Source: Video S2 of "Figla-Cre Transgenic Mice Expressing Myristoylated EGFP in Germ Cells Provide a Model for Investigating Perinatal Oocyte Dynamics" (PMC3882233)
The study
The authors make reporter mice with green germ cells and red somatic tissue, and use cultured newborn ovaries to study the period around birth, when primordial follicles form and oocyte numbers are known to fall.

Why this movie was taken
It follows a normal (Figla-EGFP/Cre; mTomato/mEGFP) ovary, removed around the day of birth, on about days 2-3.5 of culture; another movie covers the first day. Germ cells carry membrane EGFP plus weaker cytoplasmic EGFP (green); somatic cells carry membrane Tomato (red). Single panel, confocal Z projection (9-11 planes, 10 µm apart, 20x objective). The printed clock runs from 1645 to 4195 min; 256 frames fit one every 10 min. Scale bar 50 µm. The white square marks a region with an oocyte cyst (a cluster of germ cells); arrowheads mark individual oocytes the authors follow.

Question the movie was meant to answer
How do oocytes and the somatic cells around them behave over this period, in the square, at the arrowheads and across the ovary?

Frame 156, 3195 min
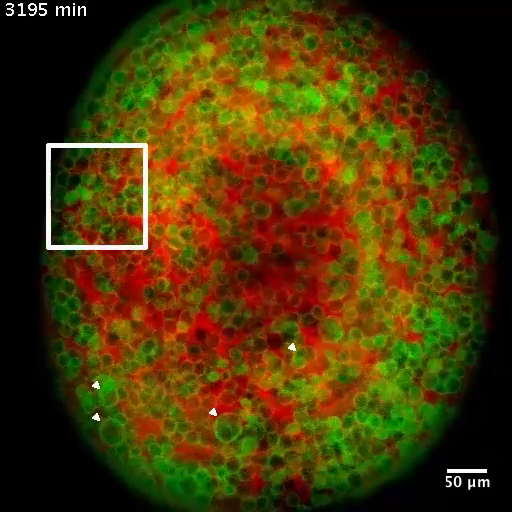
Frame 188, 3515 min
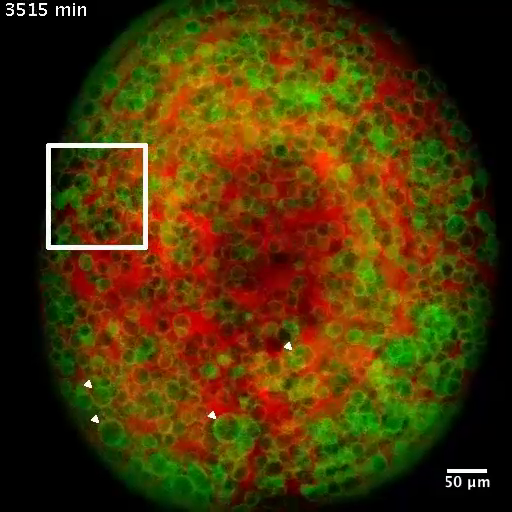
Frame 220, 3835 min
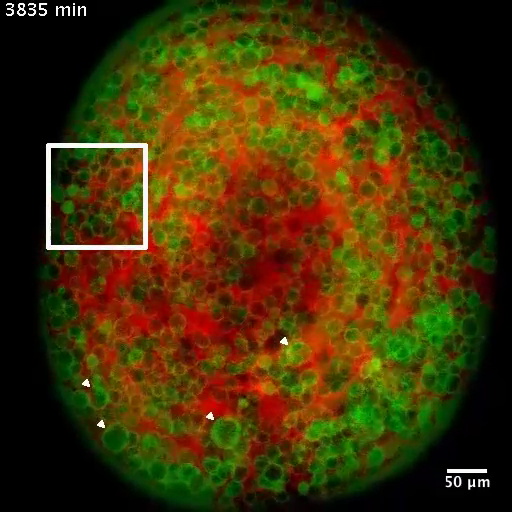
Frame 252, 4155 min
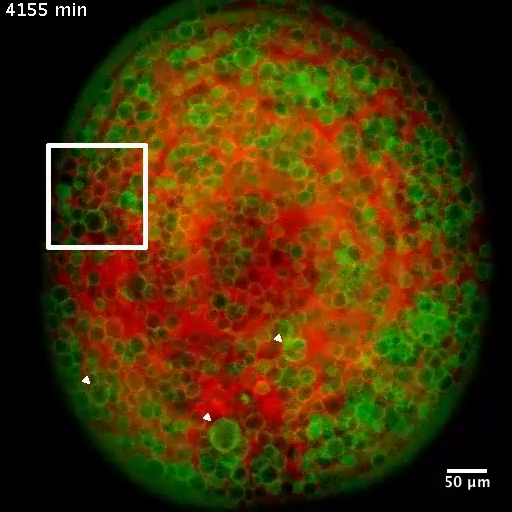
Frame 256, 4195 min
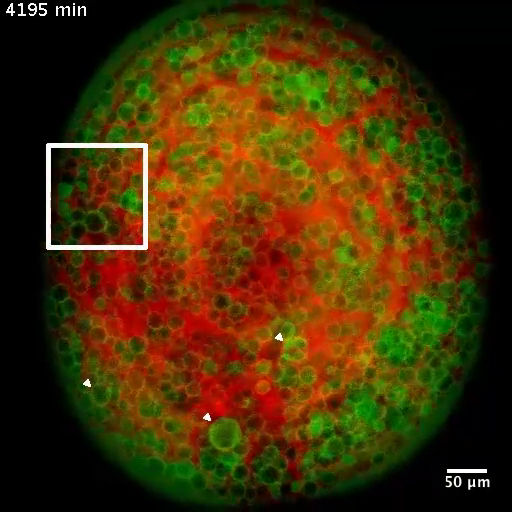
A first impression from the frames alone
A stable enlarged oocyte collapses within one 10-minute interval. Frames: the oocyte keeps an intact EGFP ring about 30 µm wide to 3845 min. By 3855 min the ring is gone and a compact EGFP patch lies at its former centre, with EGFP there up by about a third. Neighbours keep their places and outlines. The patch then fades over more than three hours. Inference: sudden rupture or contraction of a dying oocyte, followed by slow clearance, after about a day of nearly stable size. An abrupt end without earlier shrinkage differs from gradual condensation and suggests a quick loss of membrane integrity or attachment. No death marker is present.

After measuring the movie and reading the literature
A large oocyte suddenly crumples in cultured ovary
In a cultured newborn mouse ovary, one of four followed egg cells changed within 10-20 minutes from a hollow green ring about 32 micrometres wide into a smaller, brighter lump that later faded, but the same ring had abruptly shrunk and recovered five hours earlier, so a shift in depth remains a serious alternative to sudden death.

One of the four arrowed oocytes, in one movie, loses its ring abruptly. What is untested comes first: only the separate planes could show that the cell stayed at the same depth, and only a marker could show that it died. Neither is available.

The ring is intact at 3845 min and replaced at 3855 min by a filled, brighter patch. The patch measures 27.7 µm at first, 24.9 in the next frame and about 22 after an hour, against 31.8 before. Core green rises 44% at once and 53% by 3875 min, holds for over two hours, then fades. Video-codec copying of frame 220 into 221 makes 20 minutes the safe time bound. The change at that step is centred on this oocyte: the three worst of 934 grid points lie on it.

Two of the reader's supports fail. The oocyte was not simply stable: at 3555 min its ring shrank from 31.0 to 24.3 µm in one interval and recovered by about 3615 min, with neighbours unaffected. And neighbours did not all keep their outlines: two patches on its right and lower right changed unusually over 219-224, by eye mainly at 219-221. The earlier dip matches what a one-plane depth shift would do to a 31 µm sphere at the edge of the stack, although a reversible contraction would look the same.

I therefore put compaction of a dying oocyte at about 50% and a depth shift at about 33%. Compaction is favoured because the patch keeps shrinking, never regains a ring and fades, and because the authors, who had the stacks, call two of the four arrowed growing oocytes atretic. Rupture is less likely: green does not leave the patch or brighten the margin. But summed green rises instead of staying constant, so intensity cannot prove compaction.

The paper thus reports the fate of two arrowed oocytes, but not which, when or how fast. Figure 6A, the only still time-lapse among the figures opened (1, 4, 5, 6), shows a different, smaller oocyte degrading over about three hours. No match was found in three other movies, which test it poorly.

The nearest study opened, PMC12796176, describes gradual shrinkage or fragmentation into debris, mostly sampled every 1.5 h. What would be new is only the speed and single-lump form in this one oocyte. Atresia itself is ordinary, and the kinetics need the raw planes.

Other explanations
(1) The oocyte, at the edge of the imaged depth, moved relative to the planes, so a cap is seen instead of the equator, about 33%. For: planes are 10 µm apart; the reversible dip to 24.3 µm is the size a 31 µm sphere would show if cut about 10 µm from its equator, one plane step (arithmetic inference); ring centre and brightness step at 219->220 and adjacent cells alter at 219-221; an en-face cap would look filled and bright. Against: five of six neighbouring patches stay at 0.94-0.97 at the collapse; unlike the dip, the ring did not return in the remaining 34 frames; the authors' atresia statement.
(2) Lytic rupture, about 12%. For: speed; small green protrusion toward the margin at 222. Against: green in the patch rises and the margin does not brighten. Membrane EGFP could outlast lysis.
(3) Stage jump, splice or codec artefact, about 3%. Against: whole-region correlation 0.954 and a persistent local change; codec copying only blurs timing.
(4) Extrusion, or a somatic cell as trigger, about 2%: the patch stays at the old centre for hours and no red cell is seen arriving.

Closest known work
PMC12796176 (opened by passages), the nearest: live 4D imaging of mouse ovaries sorts oocyte elimination into shrinkage, defined as gradually decreasing size, and degradation, defined as forming several small debris pieces; also refers to an "oocyte burst". Same: oocyte death watched live with membrane EGFP. Differs: mostly 1.5 h sampling; no one-lump collapse within 20 min in the passages read. What is left as new is only the timing and form in one enlarged oocyte, if it is real.
PMC3882233 (opened; source): this oocyte is one of four arrowed, two called atretic; no kinetics.
PMC13226715 (opened by passages): synchronous degeneration of germ-cell clusters, shown at 100-min intervals. Differs: clusters, earlier stage.
PMC12503487 (abstract only): wave 1 growing follicles mostly undergo atresia; later, not live timing.
PMC3430301 (abstract only): staurosporine starts apoptotic shrinkage of HeLa cells within 2-5 min, so abrupt shrinkage of dying cells is known in general.

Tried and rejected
Fit error as the cause of the 192-197 dip: my first view; rejected, the dip is visible.
Conserved green as proof of compaction: rejected, the fixed-mask sum rises.
Swelling before collapse: 30.9 to 32.0 µm over the last 12 frames, slope over 206-221 not significant (p=0.29), similar sizes at 144-161; not claimed.
Leak of EGFP to the margin: no rise.
Global jump or splice: rejected.
Matching collapses elsewhere: top candidates viewed were movement, drift or an arrowhead passing.
Other three arrowed oocytes: the lowest central one stays intact to the end; the one near x=283, y=340 becomes two bodies inside one outline; the upper left becomes compact and bright by about 220-235, then shows an outline again. Which is the second atretic cell was not settled, and the upper-left case also shows that apparent compaction can reverse.

